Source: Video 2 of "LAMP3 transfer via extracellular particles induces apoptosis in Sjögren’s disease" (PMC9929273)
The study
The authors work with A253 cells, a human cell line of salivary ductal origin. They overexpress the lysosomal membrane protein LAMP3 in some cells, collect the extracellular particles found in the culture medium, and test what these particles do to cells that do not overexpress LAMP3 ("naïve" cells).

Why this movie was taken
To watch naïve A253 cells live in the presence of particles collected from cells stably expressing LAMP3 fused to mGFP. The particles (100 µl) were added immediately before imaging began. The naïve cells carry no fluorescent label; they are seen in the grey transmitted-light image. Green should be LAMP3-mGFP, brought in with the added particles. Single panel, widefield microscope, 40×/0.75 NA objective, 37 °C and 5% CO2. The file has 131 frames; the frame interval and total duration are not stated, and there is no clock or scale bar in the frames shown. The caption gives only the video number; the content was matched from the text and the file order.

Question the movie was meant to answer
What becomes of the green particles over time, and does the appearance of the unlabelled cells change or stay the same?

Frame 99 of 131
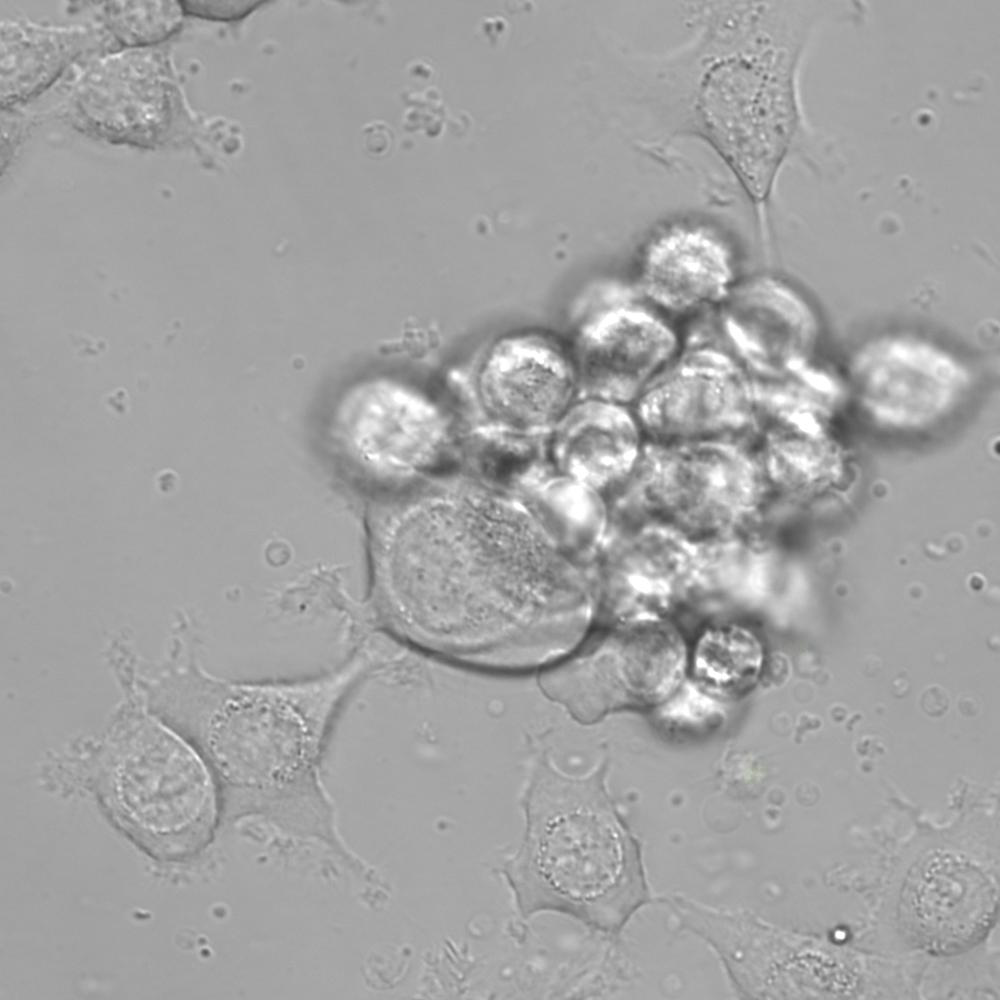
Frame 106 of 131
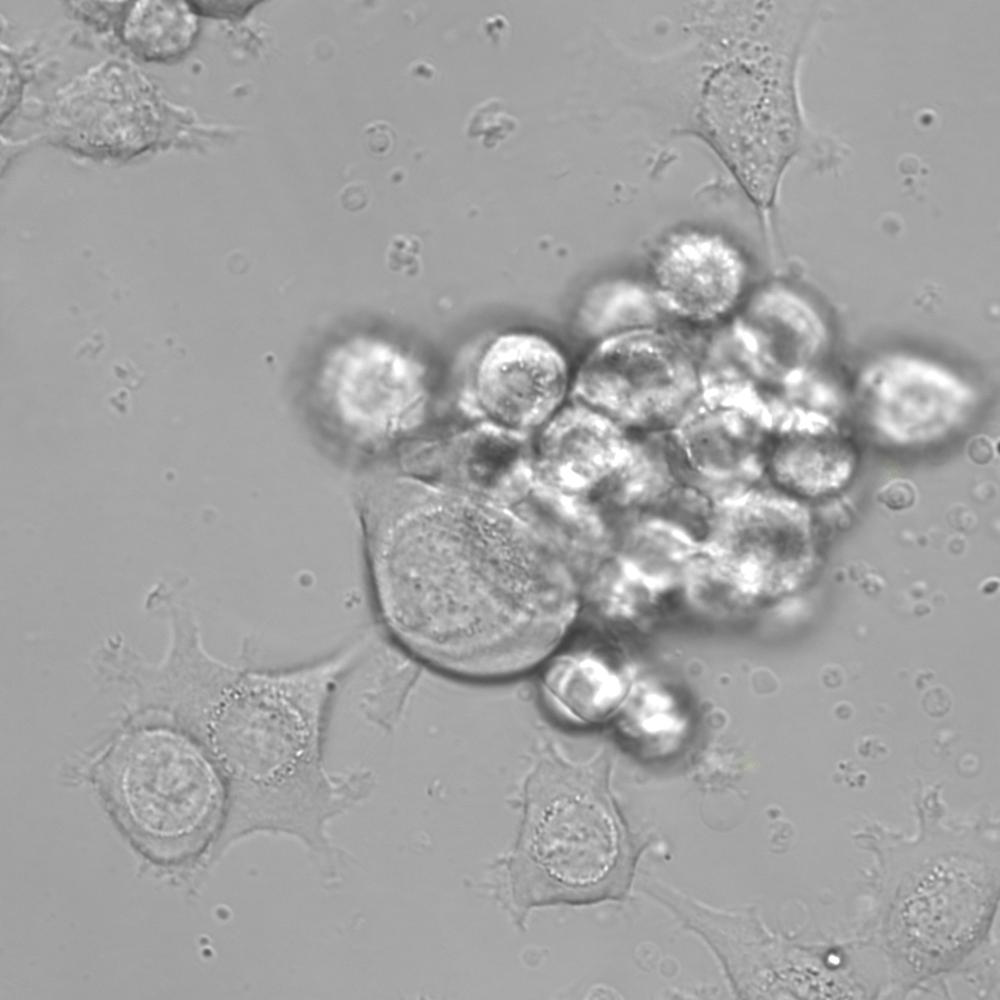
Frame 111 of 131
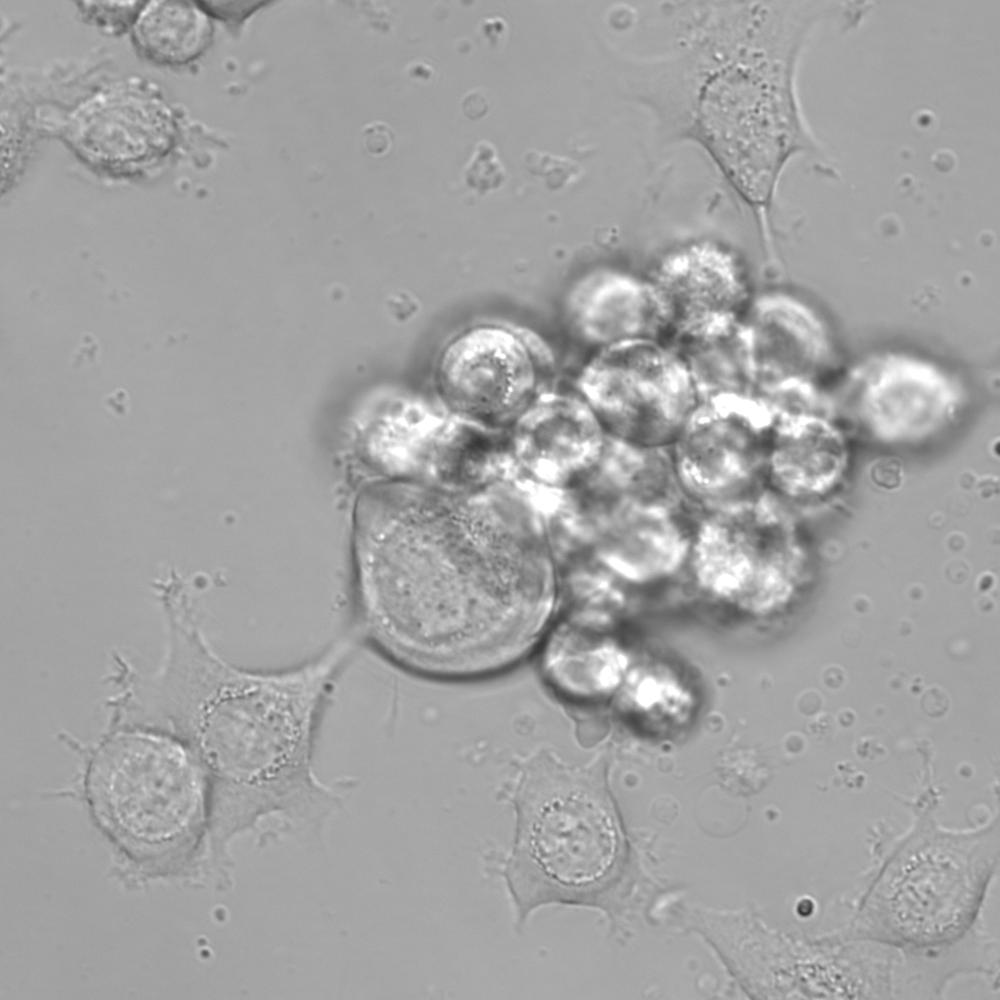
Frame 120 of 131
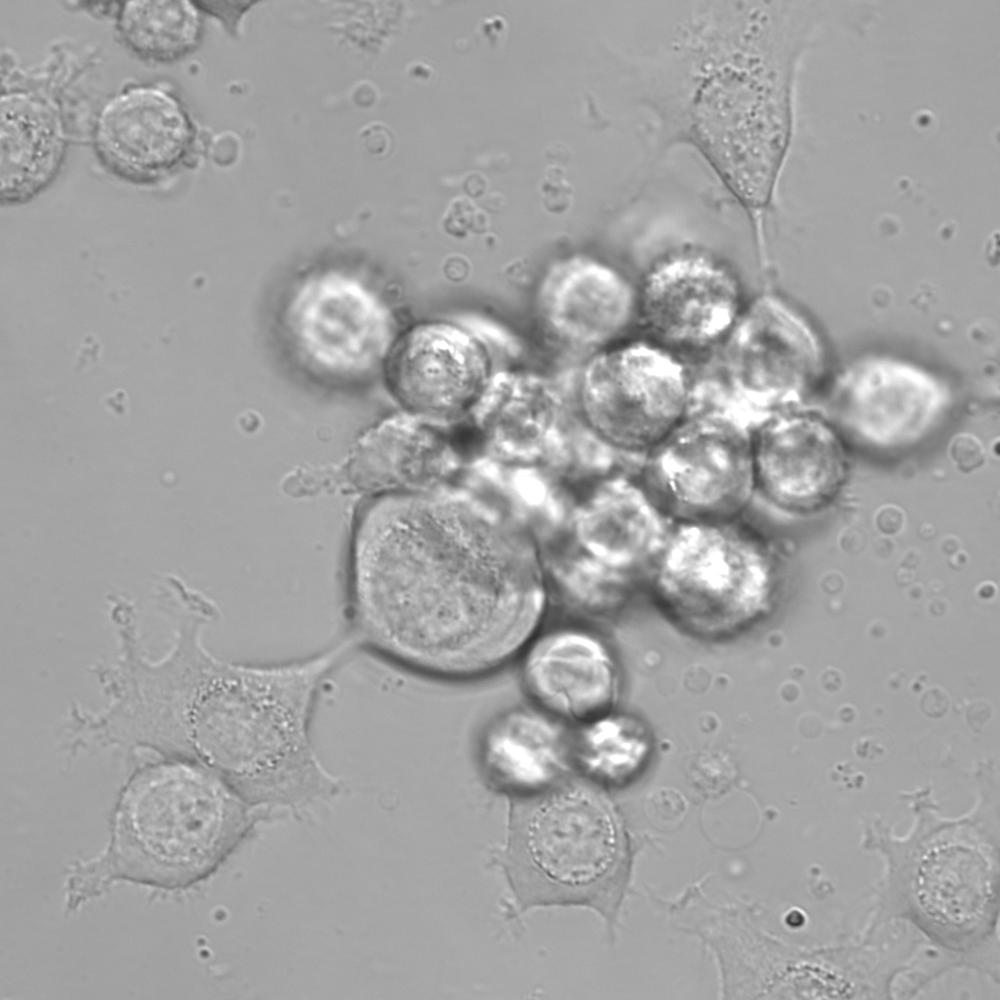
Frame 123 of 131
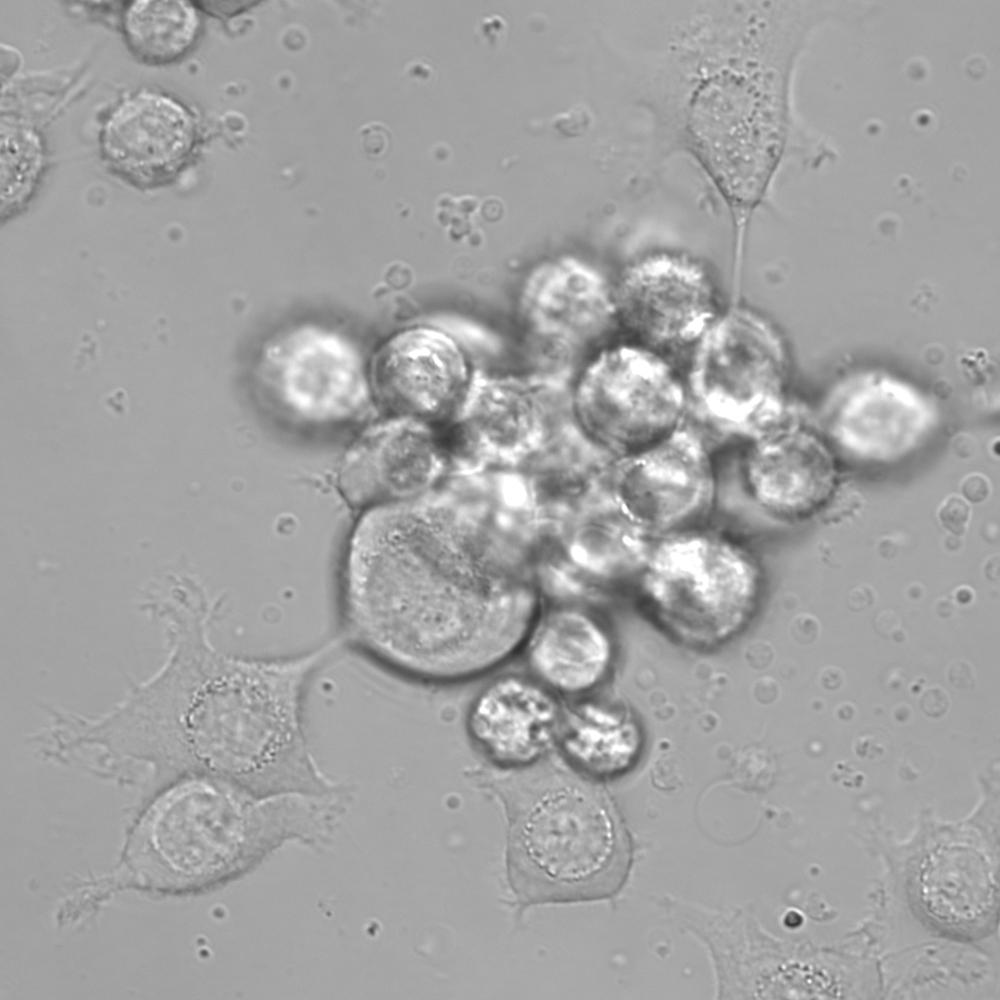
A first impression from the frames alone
Detached cells become matching spheres packed with coarse refractile vesicles. Seen: one sphere filled with coarse, bright and dark vesicles and with no clear nucleus is visible at 99-105. Two lumpy bodies at 120-123 become two similar spheres by 127, and both stay smooth and intact to 131. They look quite different from the blebbing heap on the mound's flank, so there may be two distinct routes of deterioration. Inference: swollen endolysosomes, lipid droplets, vacuolation or a non-lytic dying state. A lysosomal origin would be notable because the added particles carry a lysosomal membrane protein, but no label was detectable by this time and no control is shown.

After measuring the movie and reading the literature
Two loose, coarse-grained cells, probably ordinary dead cells
Two loose cells beside a clump of salivary cells end the movie as smooth-edged balls packed with coarse grains, but at least one such ball was already there about 25 frames earlier, much of the late "change" is a change of focus, and nothing ties the balls to the added particles.

The tests that would decide cause, namely a viability dye, a lysosome or lipid marker and a control-particle movie, cannot be run on this material. What follows concerns two spheres in one movie.

The first reader saw detached cells turn into matching spheres of coarse refractile vesicles, and suggested swollen endolysosomes or a second route of death. The spheres are real; the late turning is mostly not.

By 125 two loose, smooth-rimmed bodies, about 75-88 pixels across, lie below the mound, packed with coarse grains and showing no nucleus. Their fine contrast (24-29) exceeds that of a spread neighbour's nucleus (8-12) and of the ruffling round cell beside them (12-19). Noise or display scaling does not explain it.

Following every frame from 95 to 126, I find two bodies and one ruffling cell. One body is blurred at 95-98, sharply granular at 99-105, then mostly blurred again until the right sphere becomes sharp at 125 after moving clear. Contrast at 99-105 (24-27) is nearly that at the end, and a mottled small body is visible at 88-89. The simplest account is that the early sphere is one of the final two and that frames 120-127 show defocused spheres settling into focus. Identity is inferred; a grain-pattern match between 105 and 125 came out at null, 0.41.

Grain movement gives a mixed answer. In the right sphere the pattern turns almost unchanged, 0.97 in each of the last two steps against 0.41-0.48 for mismatched pairs. The left sphere ranges 0.40-0.82, and the sphere at 99-105 is at null in 4 of 6 steps. A living nucleus also reaches 0.93. So a set interior is at most a hint from one sphere, and vesicles still moving earlier are not excluded.

Two routes of deterioration are not supported: the flank cell is itself rounded and granular until about 126, then a fragmented heap at 128-131. Intact sphere and collapse may be stages of one process.

A lysosomal origin is untested. Green in the spheres is zero, but so is the clipped background. 'Vesicle' is itself an inference, since bright and dark depend on focus.

Fig 5E, the only figure of this experiment, stops near the low thirties and the text mentions uptake and blebbing; Figs 7 and 8 treat lysosomal damage and apoptosis without such spheres. The nearest opened paper, PMC6994697, describes rounding, loss of contact and later secondary necrosis.

Verdict: two granular spheres, mistimed transformation, most likely ordinary dying or dead loose cells (about 70%). Low interest.

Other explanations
1) LAMP3-driven endolysosomal swelling or lysosomal membrane damage: about 8%. For: galectin-3 puncta in about 8% of LAMP3-particle-treated cells against about 1% of controls (Fig 7B). Against: puncta are not swollen vacuoles; no label in spheres (weak); no control movie.
2) Vacuolated or lipid-laden cell still alive: about 17%. For: intact smooth rim, ~1 um bright and dark grains, grain pattern changing in the 99-105 sphere and in L. Against: R's nearly fixed pattern; no nucleus or protrusions. Bright/dark sign depends on focus, so 'vesicle' against 'dense grain' is undecided.
3) Squamous-type differentiation or cross-linked corpse after loss of attachment (A253 is epidermoid, established knowledge): about 5%. For: R only. Against: no marker, not seen in L.
4) Focus artefact: rejected for the granular texture itself (sharp rims, contrast about 1.3-3 times neighbours); accepted for most of the claimed 120-127 transformation (about 85%).
5) 'Two distinct routes of deterioration': not supported. The flank cell, 1 of 1 followed, is itself rounded and granular until about 126 before it becomes a fragmented heap at 128-131. One route with stages is equally possible; 2 spheres and 1 heap cannot define classes.

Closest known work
NEAREST: PMC6994697 (opened): label-free time-lapse of cell death; apoptotic cells round, lose surface contact, bleb and later undergo secondary necrosis, while lytic cells swell and rupture. Same: rounding, loss of contact, intact against ruptured ends. Differs: quantitative phase, other cells and drugs, coarse-grained stage and grain motion not described in the passages read. Left as new: at most the nearly fixed grain pattern in one sphere over three frames.
PMC12384366 (opened): apoptotic contraction and blebbing against necrotic leakage in HeLa. Same contrast; differs in stimulus and imaging.
PMC3466311 (opened): lysosome-derived vacuoles and lysosomal membrane damage under EGCG in serum-free medium. Differs: drug-treated, caspase-independent.
PMC11542918 (opened): vacuoles >500 nm in suspended epithelial cells with blocked actin, fusing to one giant vacuole. Differs: many grains, no actin drug, no fusion seen.
PMC7494869 (opened): LAMP3 overexpression gives caspase-dependent apoptosis in A253; no such spheres in the passages read.
PMC9949663, PMC8292598: search abstracts only, not opened.

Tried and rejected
Rigid interior as a general property: rejected. The same search on the 99-105 sphere gave null values in 4 of 6 steps, and L is variable. Proving identity of the early sphere with R by grain pattern: failed, 0.41 = null. Label in spheres: zero, but display clipped to zero nearly everywhere, so uninformative. Spliced or repeated frames: none, smallest frame-to-frame difference 6.06 grey levels. Tracing the spheres back to attached cells: lost in blur and under the mound. Dating events: no clock, Fig 5E seconds doubtful. Eight literature searches gave no specific match for such spheres in A253.

